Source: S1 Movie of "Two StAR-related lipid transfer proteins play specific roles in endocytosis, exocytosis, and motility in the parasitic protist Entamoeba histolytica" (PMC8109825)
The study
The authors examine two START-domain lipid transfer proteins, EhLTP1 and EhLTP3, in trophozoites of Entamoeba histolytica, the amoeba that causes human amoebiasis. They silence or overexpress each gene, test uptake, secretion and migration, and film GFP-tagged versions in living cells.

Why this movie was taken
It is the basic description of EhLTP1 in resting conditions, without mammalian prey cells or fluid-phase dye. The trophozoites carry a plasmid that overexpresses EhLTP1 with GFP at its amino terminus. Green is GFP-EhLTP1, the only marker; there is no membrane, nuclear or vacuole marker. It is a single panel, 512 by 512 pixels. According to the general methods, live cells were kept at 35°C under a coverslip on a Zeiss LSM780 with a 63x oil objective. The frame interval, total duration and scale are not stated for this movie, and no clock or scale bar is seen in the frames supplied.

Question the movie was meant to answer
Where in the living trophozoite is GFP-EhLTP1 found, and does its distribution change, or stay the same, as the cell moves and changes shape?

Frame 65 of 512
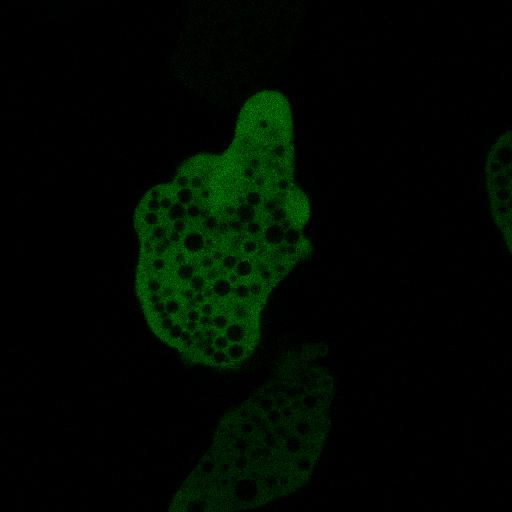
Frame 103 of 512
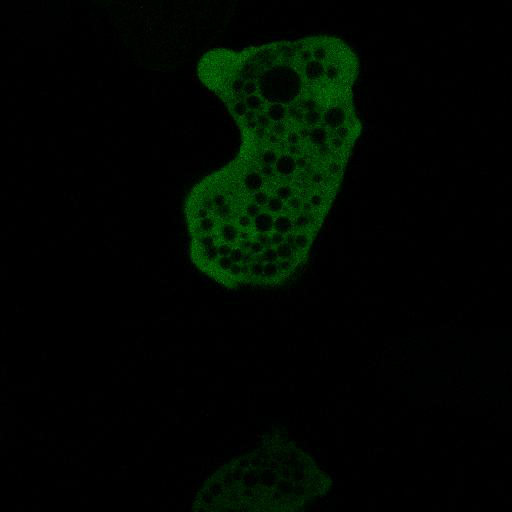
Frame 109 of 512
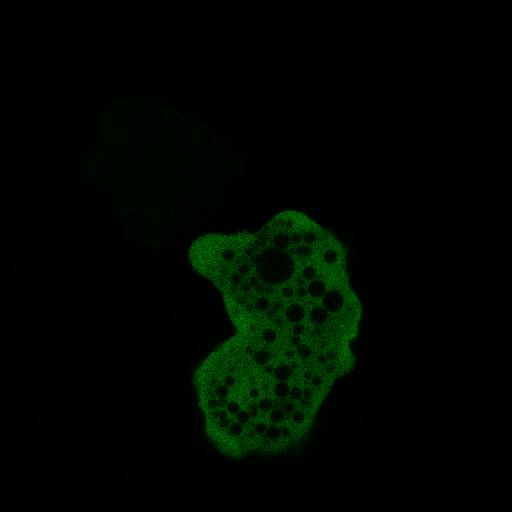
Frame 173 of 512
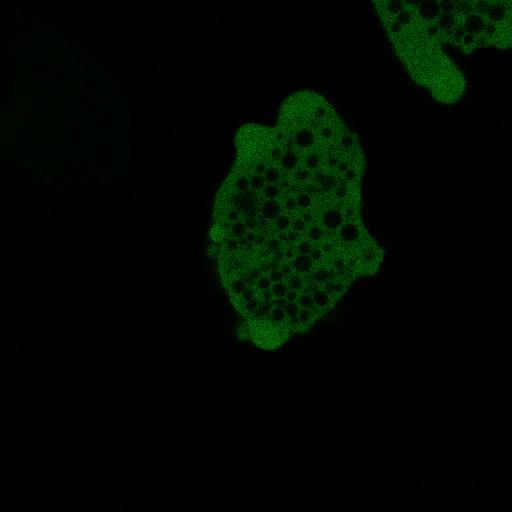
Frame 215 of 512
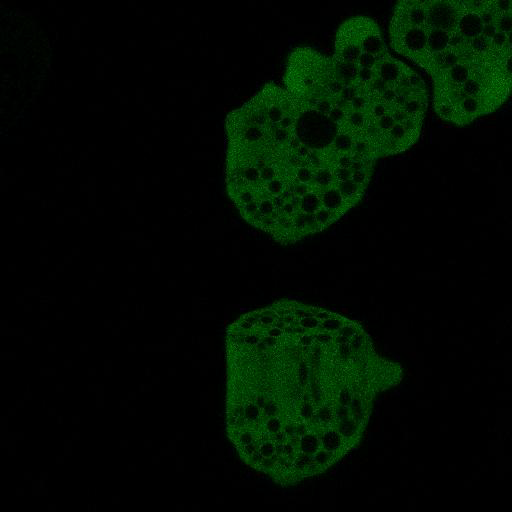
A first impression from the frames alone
Concave notches repeatedly become clear, bright patches: curvature may select bleb sites. Seen: the cleft between two lobes at 59 is replaced at 65 by a bright vacuole-free patch. Similar patches appear at notches at 277 and 394 and as a broad strip between front lobes at 477. Known: in Dictyostelium, blebs have been found to form preferentially at concave membrane regions, where membrane tension helps pull membrane off the cortex. Inference: the same geometry could explain why new outlets open beside stalled protrusions, without requiring a biochemically weak base. It would also erase clefts and merge rival lobes. This is a different cause from the weak cortex I proposed.

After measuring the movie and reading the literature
One amoeba pushes out lobes from dents
In one moving amoeba, 59 of 79 sudden clear bulges began where the outline dips inward, which is more than chance, and in a few cases a bulge filled the gap between two lobes within one frame.

Cause cannot be tested here: there is no actin or membrane label and no change of tension. Replication was tested and is weak. What follows is about one tracked trophozoite.

The first reader was right about the notches. Frame-by-frame, four of four named examples are real: a deep cleft at 60 becomes bright, vacuole-free cytoplasm at 61, and the same happens at 274-275, 392-393 and 472-473; 198-199 is a fifth. Windows in these gaps rise to 79-133, above the cell's cytosol level of 60-81. None lies at a stage jump or duplicate frame.

The reader's contour test was then run. Of 79 abrupt clear onsets, 59 began on arcs of negative curvature (75%), against 28-29% of random or non-advancing arcs and 40% of nearby arcs. Most dips were mild; only 9 of 79 were strongly concave over the whole base. Onset rate falls from 299 to 8 per 100,000 outline pixels from most concave to moderately convex, then 22. A second run gave a median concavity percentile of 0.066 over 66 onsets.

Several measurements go the other way. One of four segments tested shows no significant bias. The movie played backwards has no overall bias, but only nine events, two of them in the most concave bin. With GFP-EhLTP3 the bias is weak, and its reversed control puts 7 of 22 events in that bin. With GFP alone it is not significant against nearby outline (14 onsets). Some geometric inflation is therefore likely.

The bulges look like blebs, with filling in one frame and organelles entering later, but this is inference. Curvature keeps an effect after allowing for recent growth, front position and radius. Front concavities are about 2.3 times as productive as rear ones, the rear resting on three concave onsets, and notches in S4 and S9 stay open for many frames. Curvature is not sufficient. Membrane tension, a weak cortex beside a lobe and actin-based splitting all remain.

Brightness does not require EhLTP1 recruitment: the brightest region to cytosol is 1.56 here and 1.55 in GFP alone, though new areas were slightly brighter here, 1.22 against 1.06-1.15.

The paper counts pseudopods (S7 Fig) but, in passages found, not where they open. The nearest result, in Dictyostelium, already has concave sites, pseudopod flanks and a front-directing factor (PMC5532237); pressure-driven blebbing in E. histolytica is also known (PMC5569094). What remains new is a bias measured in one Entamoeba cell.

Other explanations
1. Weak cortex at the neck beside a lobe, concavity only a marker; about 0.35 as main cause. For: front excess; PMC5532237 needed an extra front-directing factor and proposes talin. Against: the curvature effect remains after adjusting for recent growth, but that is a poor proxy for cortex. Untested.
2. Actin-driven pseudopod splitting at the flank; about 0.2. For: ordered splitting and concave lobe-body junctions in Dictyostelium (PMC2668753). Against: one-frame, vacuole-free filling. No actin marker.
3. Measurement geometry: any filling-in smooths concavities; about 0.15 as main cause. For: reversed movies also put 2 of 9 (main), 2 of 6 (S9) and 7 of 22 (S4) events in the most concave bin. Against: reversed main has no overall percentile shift, and the local comparison holds in the main movie.
4. Lobes swinging together; below 0.1 for the named examples. Against: at 472-473 and 198-199 the lobes keep place and new clear cytoplasm fills the gap. The S9 cleft narrows gradually without a bright patch.
5. Out-of-plane cytoplasm entering the optical section; about 0.1, no z data.
6. EhLTP1 recruitment makes patches bright; not needed. Brightest region to cytosol is 1.56 here, 1.55 in GFP alone. Against that: new areas relative to cell body were 1.22 here and 1.06-1.15 in S9, and the EhLTP3 cell had 1.98; one cell each, different settings, so a small enrichment is not excluded.
(Rivals overlap, so the figures do not sum to one.)

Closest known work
Nearest: PMC5532237 (opened, passages). Dictyostelium blebs form preferentially from concave regions, on either side of pseudopods; concave uropod flanks do not bleb; geometry alone fails in elongated cells. Same: concave bias, flank position, front excess. Differs: species, chemotaxis under agarose, actin marker.
PMC5569094 BioFlow (opened, passages): E. histolytica moves by pressure-driven blebs with influx of material; the passages read do not relate bleb site to curvature.
PMC11302856 (opened, passages): blebs and pseudopodia on uncoated glass with pressure gradients; cites pseudorandom blebbing (Maugis 2010, not opened).
PMC2668753 (opened, passages): ordered pseudopod splitting in Dictyostelium, concave lobe-body junctions.
PMC5986921 (opened, no match for bleb, hydrostatic, concave or curvature).
PMC6375592, PMC9037949: abstract openings only.
What is left as new: the concave bias measured in one E. histolytica cell, and clefts between lobes filled within a frame.

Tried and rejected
Longer clearing of notch patches than of other bulges: no difference (28 concave v 18 others, p 0.32-0.80). EhLTP1-specific brightness: not needed, not fully excluded. Lobes folding together: rejected by eye at 472-473 and 198-199. First segmentation lost edge vacuoles and jumped cells; replaced in a check. A check gave no output; rerun as 33-34. S9 at 1-frame steps was too sparse (4 onsets). Reversed-movie control is too small (9 events) to settle the geometric rival.

